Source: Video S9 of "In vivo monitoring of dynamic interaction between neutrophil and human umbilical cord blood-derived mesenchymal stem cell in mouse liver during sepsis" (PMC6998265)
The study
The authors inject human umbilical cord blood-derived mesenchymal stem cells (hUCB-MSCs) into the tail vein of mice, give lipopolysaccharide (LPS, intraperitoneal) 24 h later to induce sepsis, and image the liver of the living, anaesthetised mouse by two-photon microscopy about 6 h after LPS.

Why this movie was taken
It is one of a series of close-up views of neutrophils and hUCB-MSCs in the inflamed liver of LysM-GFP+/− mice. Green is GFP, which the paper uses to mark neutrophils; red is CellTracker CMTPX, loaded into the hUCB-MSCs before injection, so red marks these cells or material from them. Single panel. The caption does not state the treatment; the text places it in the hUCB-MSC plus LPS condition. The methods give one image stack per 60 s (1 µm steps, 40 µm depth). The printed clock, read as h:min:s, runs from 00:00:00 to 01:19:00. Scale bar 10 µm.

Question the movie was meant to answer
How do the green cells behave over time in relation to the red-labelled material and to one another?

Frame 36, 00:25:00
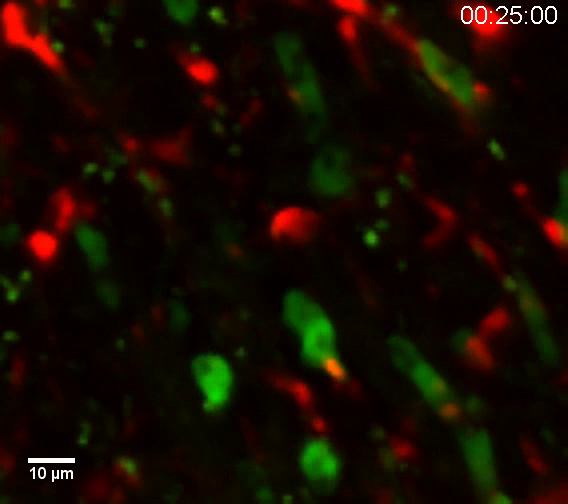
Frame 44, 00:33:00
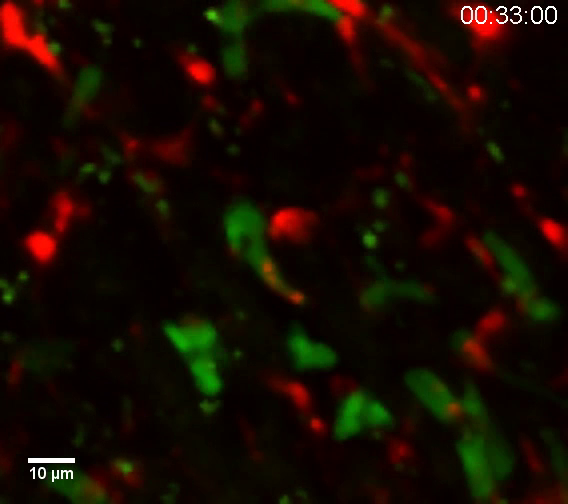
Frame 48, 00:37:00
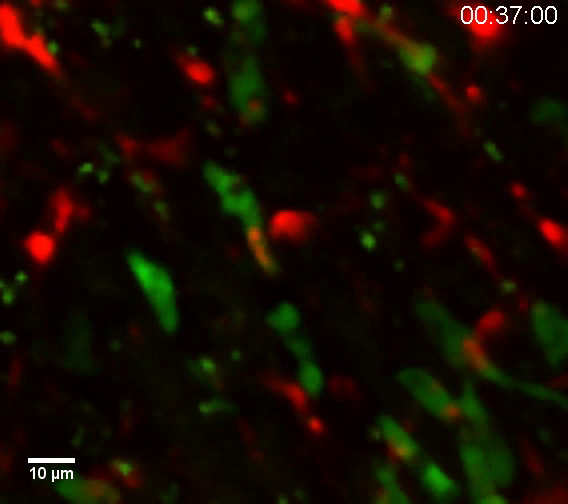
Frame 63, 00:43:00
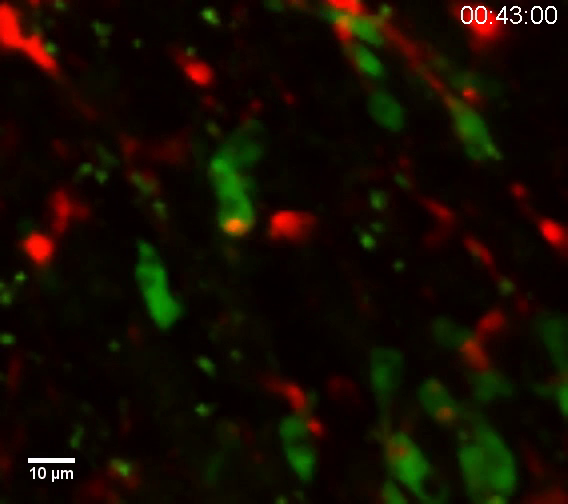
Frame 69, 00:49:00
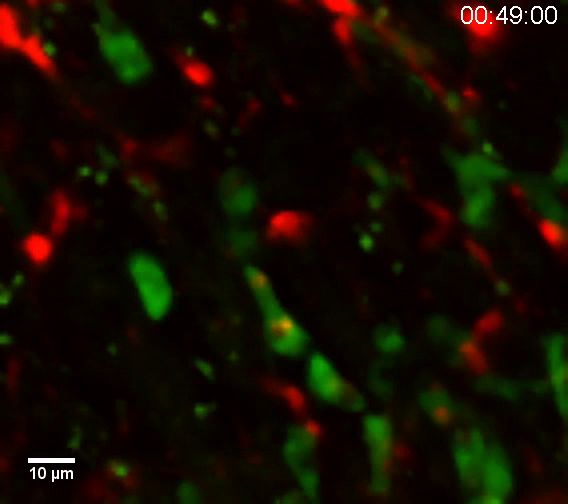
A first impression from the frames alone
One neutrophil keeps a CMTPX cargo for about 50 min through repeated stretching and apparent polarity reversals. Seen: almost all CMTPX stays put when neutrophils cross it, but one body travels with a GFP cell. It is at the rear at 24-40 min, behind a new front at 44-49 min, near the centre at 67 min and in the leading end at 68 min. It changes from compact to beaded and back. Inference: material merely stuck to a uropod should stay at the rear, so a cargo that visits rear, centre and front fits soft phagosomal contents better, or several linked vesicles. Surface adhesion and overlap in depth remain possible, and by 79 min it is unclear which cell owns the cargo.

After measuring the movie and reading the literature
Immune cell carries stem-cell debris, shifting within it
In one septic mouse liver, a clump of dye from injected stem cells travels with green immune cells for about 50 minutes and is not always at the tail, which fits swallowed debris, but we cannot show that it is inside a cell or that one cell held it throughout.

What could not be shown comes first. This movie has no depth information, so whether the debris is inside the cell is untested. One continuous owner is not shown. The no-LPS movie could not be opened.

What is seen: one large CMTPX body travels with green cells for about 50 min, while 17 of 17 fixed red bodies stay within about 1 µm, even though green cells cross six of them. Bleed-through and drift do not explain this. The body is compact, then beaded, then in two or three pieces, then mostly compact again.

The first reader's claim that the cargo visits rear, centre and front holds only in a narrow form. Measured against the cell's own displacement, the largest piece lies in the front half in 6 of 15 intervals and in the rear half in 9; it passes two thirds of the way forward in 2. The centre of all red never passes 0.61. Much of the apparent change of place is the cell turning: at 43-46 min and again after 70 min, front and rear swap around the load. This would happen to a surface load as well. Only one stretch speaks directly for movement inside the cell: from 63 to 68 min the cell keeps its direction and the largest piece goes from 0.36 to 0.77. A minor piece brightens at the same time, so changes of depth could contribute.

GFP over the load is about 0.7 of the rest of the cell while it sits on a thin tail and about 1.5 later. That places it over the cell body later, but a phagosome should lower GFP, and it does not. Cargo red falls about as much as a fading fixed body from frame 41 on, but is noisier before and between.

At 25-30 min and 53-61 min several cells touch, and the load could have changed owner.

In Video S8 another body is carried behind its cell in 11 of 11 readable frames: carriage repeats, the shift does not. The source paper already reports engulfed debris and moving carriers; its Figs 3 and S2 add nothing on this. PMC3625565 described an MSC-debris carrier crossing marrow for 60 min.

I judge engulfed debris most likely, about 60%. What remains new is small: one carrier, one stretch, pieces that redistribute. Orthogonal views of the original stacks would decide.

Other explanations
1. Debris on the outside of the cell, carried passively: about 20%. For: GFP 0.7 over it on a thin tail at 41-50; reversals at 63-66 and 99-101 swap front and rear around it (0.61 to 0.23); S8. Against: the 92-97 shift without a reversal (1 stretch), GFP 1.5 later. A surface load can also slide, so it is not excluded.
2. Change of owner at 36-41, 51-66 or 82-90: about 35% that at least one occurred; compatible with engulfment. For: at 36-41 cargo lies in the lower lobe, then leaves with the upper body while a green cell without cargo stays; several cells cluster at 82-90. Against: overtaking or a shape change looks the same. Never seen directly.
3. A second, dim or unlabelled cell holding the dye: about 12%. For: 22-25, red nearly outside bright GFP with a dim strand behind. Against: from 62 red lies within GFP contours.
4. Depth overlap alone or bleed-through: under 5%; controls in checks.
5. Recording artefact: stills and the frame-102 shift lie outside the measured stretches.

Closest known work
Nearest: PMC3625565 (opened passages): same mouse line, dye-labelled human MSCs in marrow; an MSC breaks up, pieces are taken up by LysM-GFP cells, one carrier traverses the marrow over 60 min. Left as new: only the position of the load along the cell and its break-up, in one carrier.
PMC6998265 (source, opened passages): engulfed debris and migrating carriers.
PMC10511239 (opened passages): neutrophils digest apoptotic hepatocytes from within in mouse liver and then seem to leave; no tracked load in passages read.
PMC6746390 (opened passages): tethered neutrophil-to-macrophage hand-over of spores and neutrophil-to-neutrophil transfer by drop-off; bears on rival 2.
PMC8595366 (opened passages): neutrophil-like cells reverse in channels by forming a front at the old rear; no load.
PMC12444860: abstract in search only, not opened.

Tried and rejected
Bleed-through and drift: rejected. Digestion of cargo: not supported, fall close to that of the fixed body, though the amount is noisy. A fragment left in the upper cell at frame 67: one frame only, none comparable in 68-85. Rising GFP over the cargo as progressive internalisation: not claimed, cell thickness explains it equally. My first wording that the piece 'rides in the leading end': narrowed after measuring against actual displacement. Excluded from counts: intervals under 1 µm (46, 47, 98), clustered frames, and 18-25 and 43-44, where the GFP mask breaks up. At frame 92, threshold 35 joins two cells (apparent 30.9 µm move); threshold 45 used.

